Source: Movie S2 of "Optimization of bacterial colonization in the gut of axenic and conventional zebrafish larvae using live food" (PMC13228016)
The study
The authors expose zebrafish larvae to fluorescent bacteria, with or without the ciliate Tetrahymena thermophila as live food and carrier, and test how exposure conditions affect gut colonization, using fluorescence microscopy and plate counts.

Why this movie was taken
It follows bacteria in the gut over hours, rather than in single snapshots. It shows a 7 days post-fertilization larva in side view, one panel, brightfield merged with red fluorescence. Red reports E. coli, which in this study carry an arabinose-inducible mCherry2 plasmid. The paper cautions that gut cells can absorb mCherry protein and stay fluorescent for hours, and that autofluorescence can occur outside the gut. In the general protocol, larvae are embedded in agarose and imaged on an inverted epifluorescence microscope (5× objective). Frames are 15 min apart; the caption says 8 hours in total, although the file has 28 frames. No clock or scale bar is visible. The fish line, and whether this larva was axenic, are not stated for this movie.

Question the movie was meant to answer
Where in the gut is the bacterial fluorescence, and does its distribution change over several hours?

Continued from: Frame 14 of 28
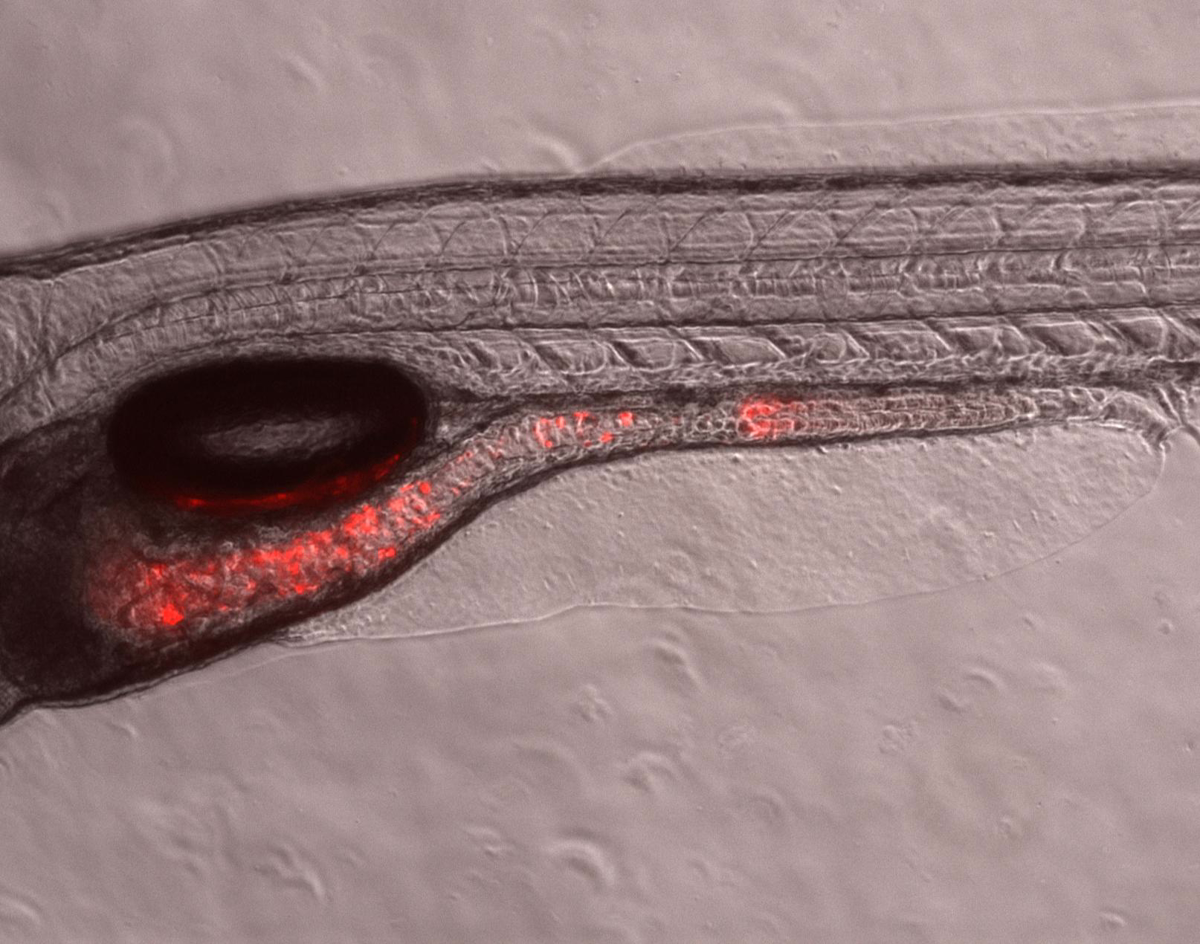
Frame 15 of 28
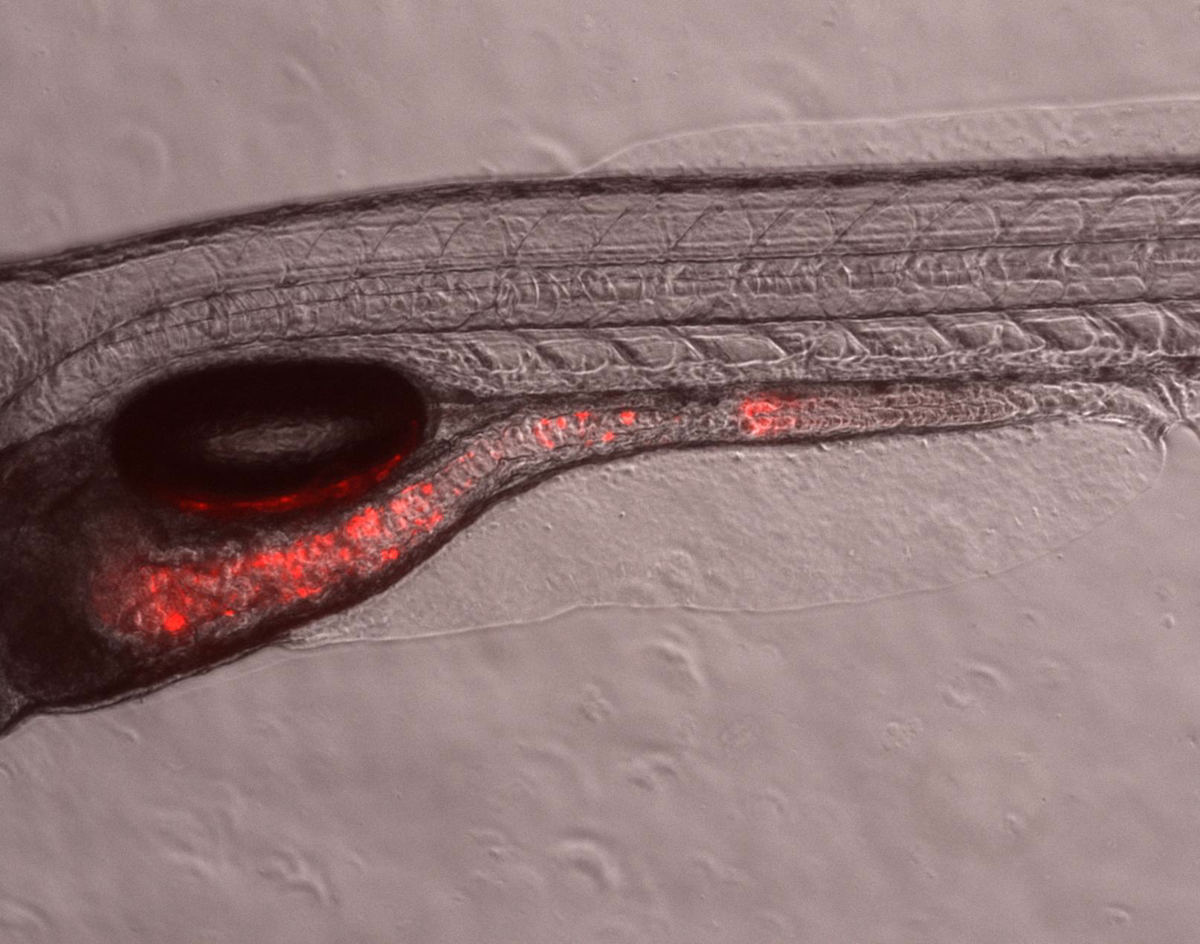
The gut now holds still, and its mCherry2 signal moves with the body rather than through the lumen. The head end dips slightly and the tail rises, carrying the swim bladder, gut and vent together. The small drop of the anterior focus therefore needs no contraction or transit, and the slow relaxation suggested earlier does not clearly continue.

Within the bulb, the bright anterior focus, the paired spots near the rear lower wall and the larger patches above them can each be matched across these 15 minutes in nearly the same arrangement. Freely mixing bacteria would probably be reshuffled, so much of this signal may be held in folds or mucus, lodged in digesta, or already inside epithelial cells. A small spot near the anterior lower wall brightens in place, which focus alone could explain.

The mid-intestinal spots keep their spacing and brightness. The distal block's rim looks more broken at the same site and is about an eighth dimmer. A changed depth could cause this, but the block may also be losing mCherry, since neither the spots nor the bulb dim with it. No mass reaches the vent.

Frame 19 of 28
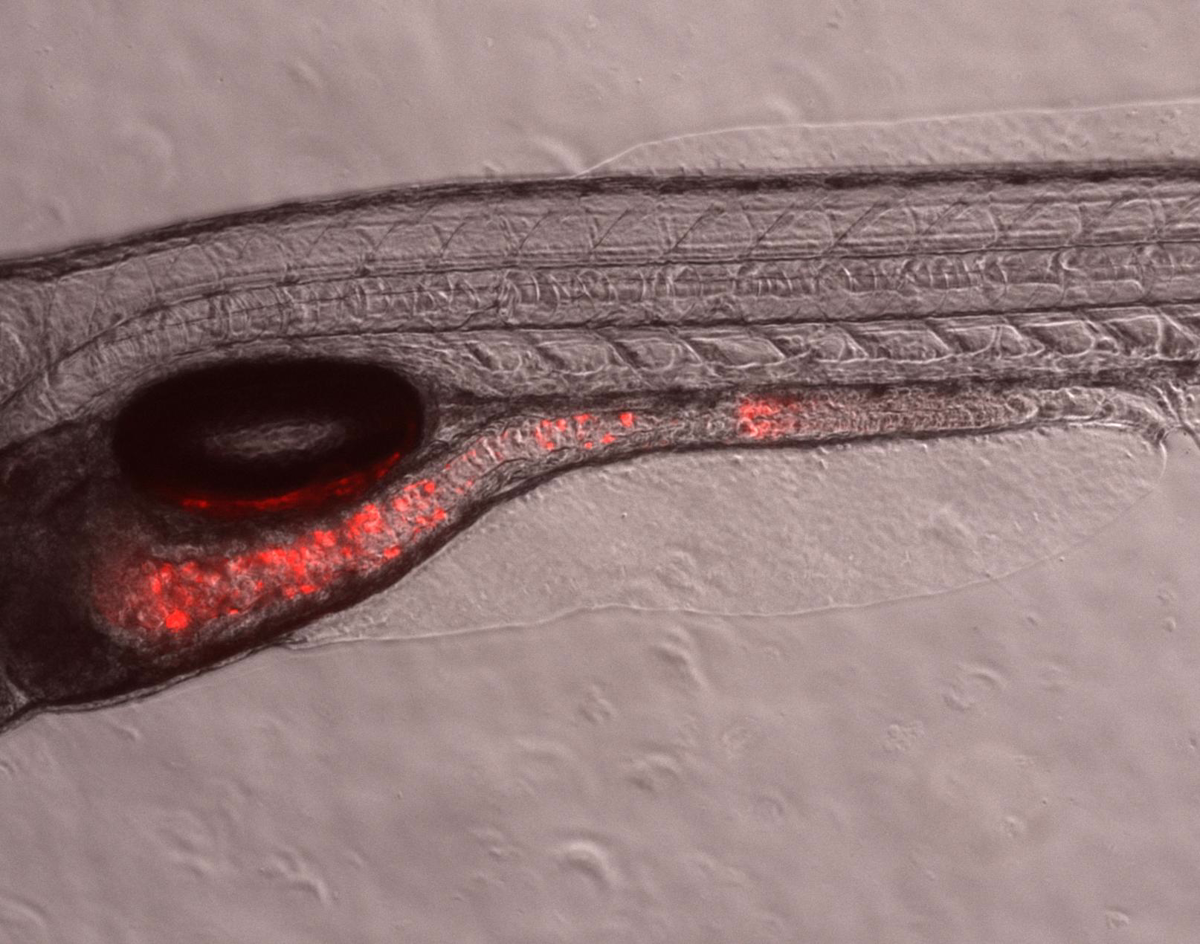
Over this hour the gut keeps its posture, and most of its bright mCherry2 signal stays in place. The large anterior focus, the small spot beside it on the lower wall, the paired spots in the rear bulb and the mid-intestinal cluster can all be matched throughout. Any muscle activity between frames is therefore not producing net transport of this signal. Such stability weakens the early idea that mixing shuffles the bulb's bright patches, and suggests they are now anchored in folds, mucus or digesta, or lie inside epithelial cells. Dimmer, freely moving bacteria could still be present unseen.

The rear bulb signal resolves into more distinct rounded spots, one near the upper wall becoming clearer at a fixed site. Protein uptake into host cells or bacterial clustering could do this, but so could a slightly different viewing depth. The distal block changes from a rim to a more filled patch at the same position, again without visible expulsion.

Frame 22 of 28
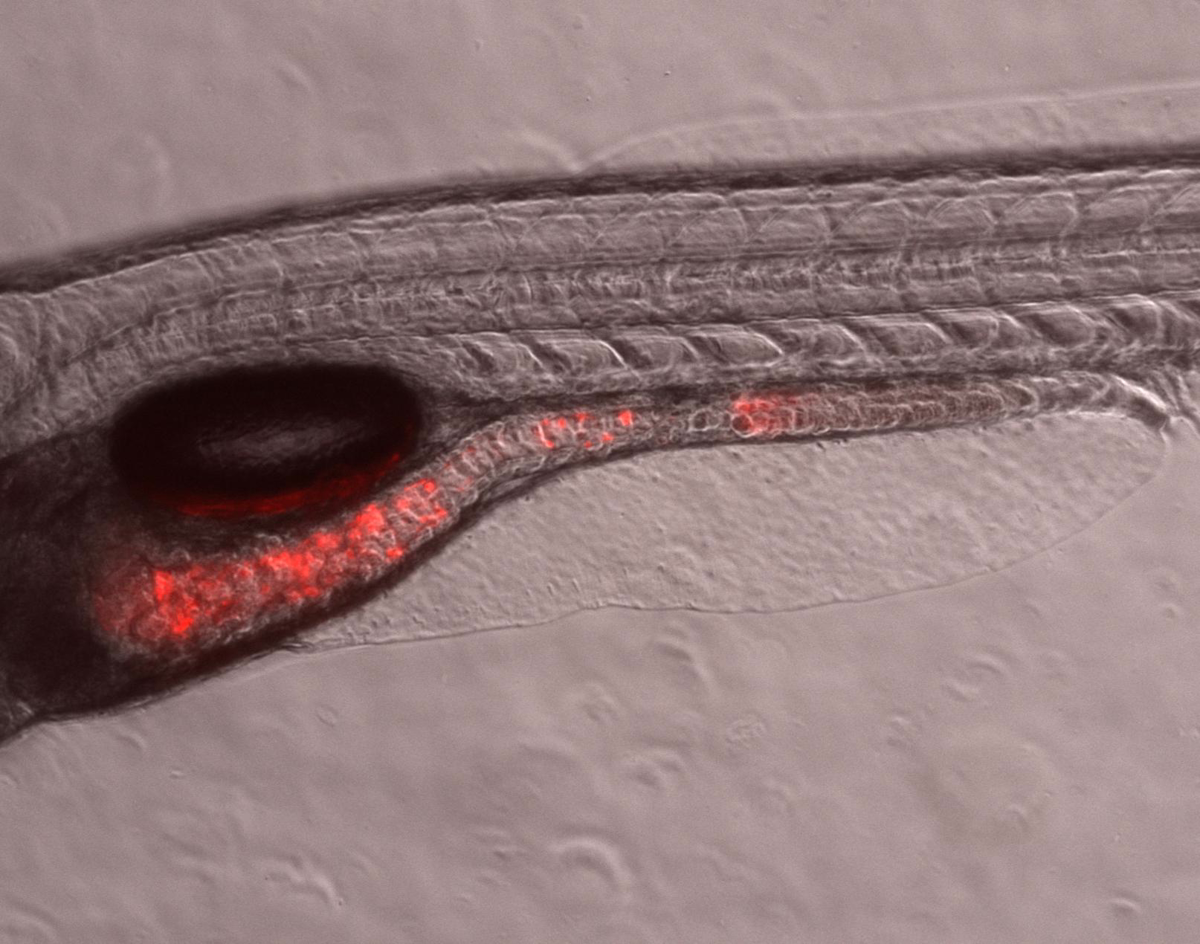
The gut keeps its mCherry2 distribution for another 45 minutes, with no net transport. The mid-intestinal spots hold their order and place, the distal block stays put, and no bright mass reaches the vent.

The one local change is in the anterior bulb. A patch just above the bright lower focus strengthens by 30 minutes, while the trunk still looks much the same, and then forms an elongated streak. Bacteria or digesta may be regathering there, or a fold may have turned into view. Because this is close to where the upper clump faded earlier, that fading now looks less like lasting dispersal, although the two cannot be shown to be the same material.

In the last 15 minutes the muscle segments blur and rounded outlines sharpen in the distal gut, so the larva probably rolled or changed depth. The block becomes smoother and dimmer in the same step, so most of that drop need not mean loss of mCherry. Its abrupt front, beside rounded, mostly unlabelled profiles, remains compatible with absorbed mCherry in enterocytes, but does not prove it.

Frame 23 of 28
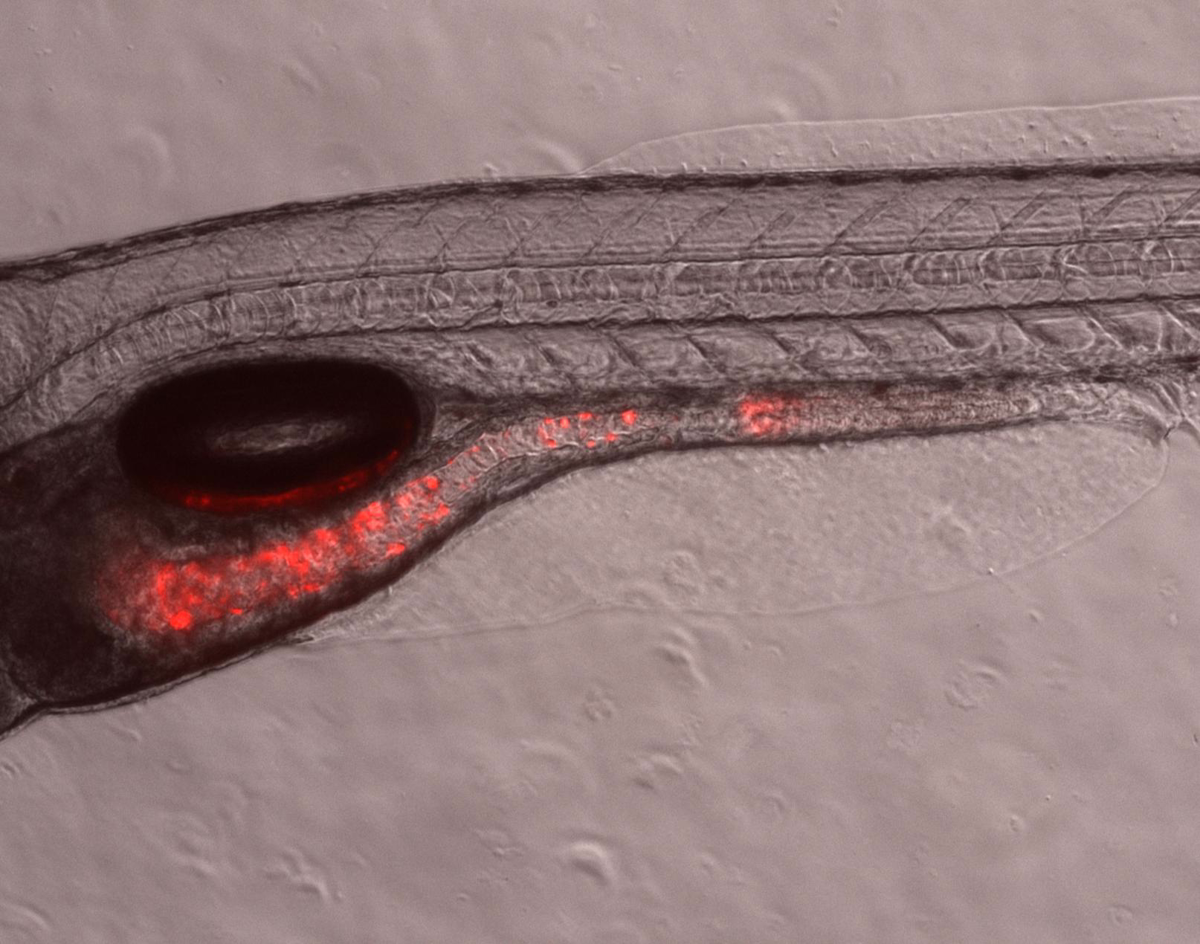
The gut retains its mCherry2 distribution while the larva itself changes posture or viewing depth. The notochord and muscle boundaries become sharp, and the head end rises slightly as the tail dips, so a small roll or tilt, perhaps with refocusing, probably explains most of the difference. The swim bladder, mid-intestinal spots and distal block shift slightly toward the vent together, with the spots in the same order, which again argues against luminal transit.

In the anterior bulb, the elongated streak becomes a rounded patch while the bright focus below it persists. That favours a fold or clump seen from another angle over the bacterial regathering suggested earlier.

The distal block resolves into upper and lower lobes behind the same front edge, compatible with signal in or along opposing walls. The rounded outlines there largely vanish as the view changes, so they now offer weaker support for enterocyte uptake than the last note implied. No bulk expulsion is visible.

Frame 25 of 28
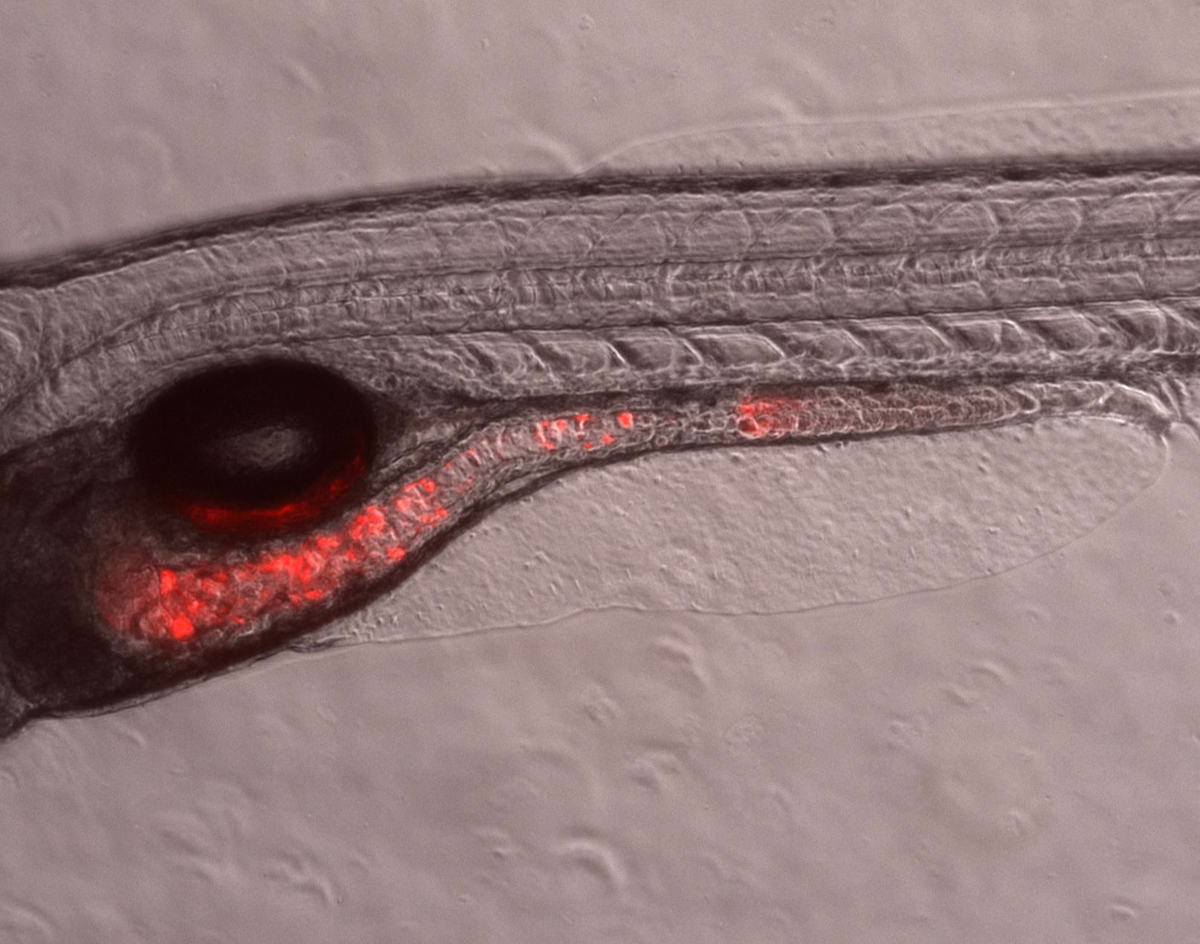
The swim bladder rounds up over these 30 minutes while the gut and its mCherry2 pattern stay in place. It steadily shortens by nearly a fifth and deepens slightly, so its gas could be redistributed at roughly constant volume. Pressure from neighbouring organs or wall tone could do this, but a changed viewing depth also alters its dark outline. A small roll, my earlier explanation for its shape changes, should not shorten it lengthwise so strongly while the trunk keeps its length.

In the gut, the bright anterior focus, rear bulb patches and mid-intestinal spots keep their sites, arguing against transit. The glow below the bladder shortens with its lower surface, compatible with redirected gut light or wall autofluorescence.

Fold outlines sharpen in the bulb, and rounded profiles return in the distal gut as the trunk view changes. They are probably real cells or vacuoles visible at this depth. Signal concentrated among the front ones again fits enterocyte uptake, without excluding adherent bacteria. No bulk expulsion is visible.

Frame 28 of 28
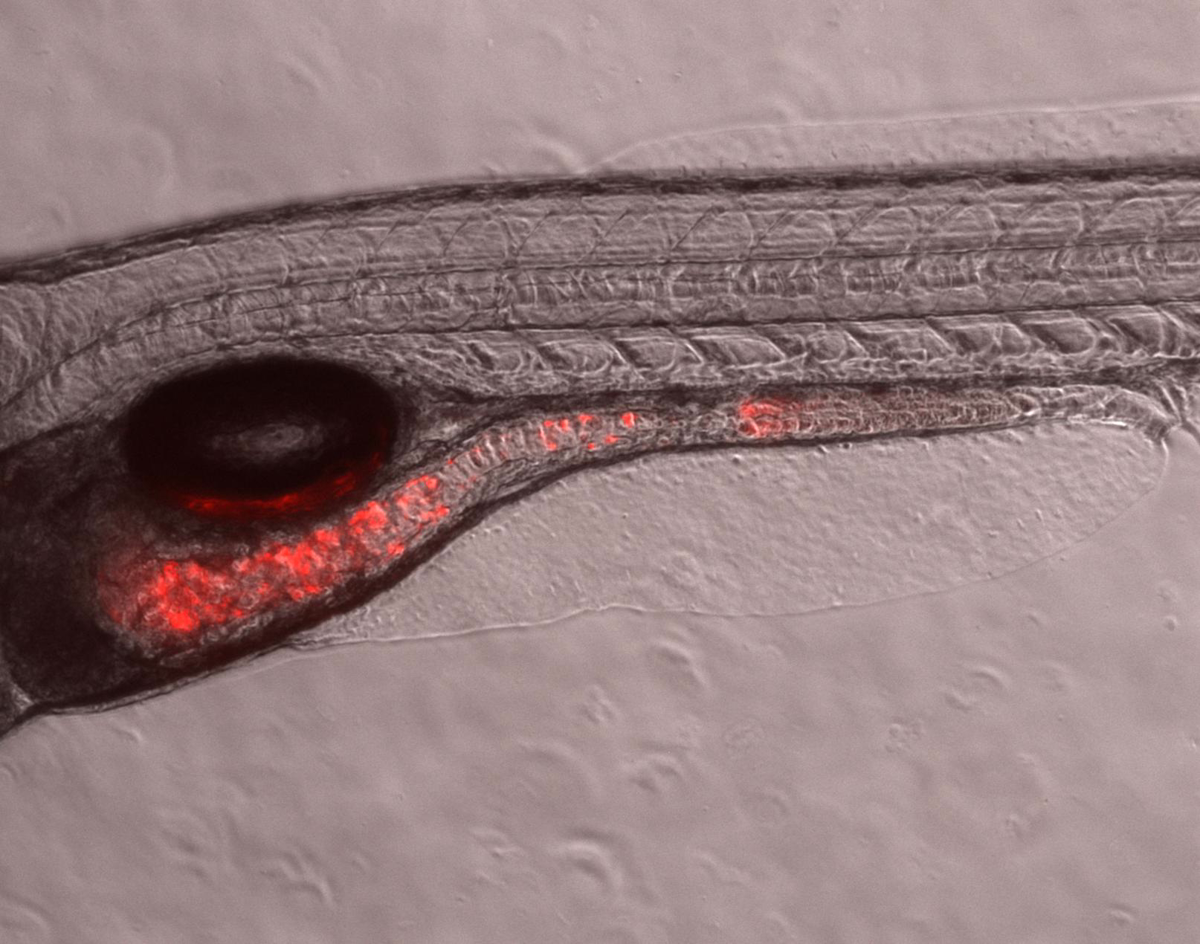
The swim bladder lengthens again, mostly in the first 15 minutes, recovering about half of its earlier shortening and becoming slightly shallower. Reversible reshaping of its gas by wall tone or neighbouring organs fits this better than gas loss, though viewing depth may contribute. The glow below spreads with it while the gut stays put, which fits either redirected gut light or wall autofluorescence.

In the anterior bulb, the upper patch dims and breaks into smaller spots while the lower focus persists. Local shuffling of bacteria or digesta could do this, as could a fold turning. The rear bulb patches, mid-intestinal spots and distal block keep their sites, and no bulk expulsion appears.

Over nearly seven hours by frame count, mCherry2 remains concentrated in the bulb, but two changes last. The bulb and mid-intestine lie farther toward the head, and the distal block has lost more than half of its signal, with its dim rear part shrinking most. The mid-intestinal spots kept their brightness, so bleaching or focus of the whole image cannot easily explain the block's loss. Slow breakdown of absorbed mCherry in enterocytes could, as could gradual loss of bacteria. This shows retained fluorescence elsewhere, probably a mixture of luminal bacteria and absorbed protein, but not that the E. coli are alive or growing.

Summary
The larval gut holds E. coli mCherry2 signal through most of the bulb, in discrete mid-intestinal spots, and in a distal block with a sharp front edge. In larvae generally, contractions mix and expel contents while folds, mucus, growth and epithelial uptake favour retention. Here the bulb and spots retain their signal over 6 h 45 min by frame count (the caption says 8 h), and no bright mass reaches the vent, but the distal block fades by more than half.

For the first 1.5 h the pattern mostly holds, with small reversible stretching of the gut. Between 1.5 and 2 h, the bulb contents and then the mid-intestinal spots shift headward while the distal block barely moves. The spots keep their order, so the gut wall probably slid or shortened, although luminal transport may have contributed in the bulb. The bulb signal gives back about a third of its shift by roughly 4 h, the spots much less, and this posture then persists. The bulb's clumps rearrange locally, and its total signal dips by about a quarter up to 3.25 h and then recovers. The block dims through most of the first 4 h and then nearly levels off. The swim bladder ends shorter than it began. Changes in tilt and viewing depth limit any reading of bacterial growth or loss in the bulb.

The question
The movie answers this partly. The location is clear: mCherry2 is concentrated in the bulb, with smaller mid-intestinal and distal deposits, in frames 1 through 28. The distribution changes in two ways. One is the headward shift in frames 7 to 9, still present in frames 14, 22 and 28, which nearly doubles the gap between the last bright spot and the block. The other is the fading of the block: it keeps about 70% of its starting signal at frame 8, about half at frame 15, and about 43% at frame 28, while the mid-intestinal spots end as bright as they began. The weak signal just behind the block also declines, and the gut nearest the vent stays unlabelled.

The movie cannot separate live bacteria from absorbed protein, and 15-minute sampling could miss brief expulsion or a balance between loss and growth. In another larval study, pathogenic E. coli left the foregut over several hours but kept a stable population near the midgut-hindgut boundary (PMC13248669), so both the retained bulb signal and the fading block differ from that case.

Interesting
1. The distal block fades while the spots do not. Its abrupt front and tapering rear, among rounded profiles, fit lysosome-rich enterocytes, whose front members absorb the most mCherry (PMC11906160). These cells break down absorbed protein: over 75% of another fluorescent protein was lost within 2 h in colonized larvae (PMC11906160). In the same study mCherry stayed level or rose from 1 to 5 h after gavage with mCherry still in the lumen, so fading here would suggest slow breakdown outpacing new uptake. Unseen loss of bacteria, or bleaching of protein that bacteria elsewhere can replace, are alternatives. I am confident of the fading, moderately confident that the block is enterocytes, and unsure of the cause. Confocal imaging with a lysosomal marker, a bacterial membrane label, unexposed controls, reduced light exposure and uptake-deficient mutants would test this.

2. The bulb and mid-intestine stay displaced headward for over four hours. This could mean sustained muscle tone or a passive change of gut position. I am confident of the shift, not its cause. Imaging every second, with and without blocking enteric nerves or muscle, and in bacteria-free larvae, would help.

3. The swim bladder's outline is about 15 to 20% shorter at the end and no deeper than at the start. Its brief rounding at 6 h partly reverses, but net gas loss, which I earlier thought unlikely, is again possible, as are wall contraction and altered viewing angle. My confidence is low. Views from the side and above would measure volume, and unmounted larvae would test whether embedding matters.

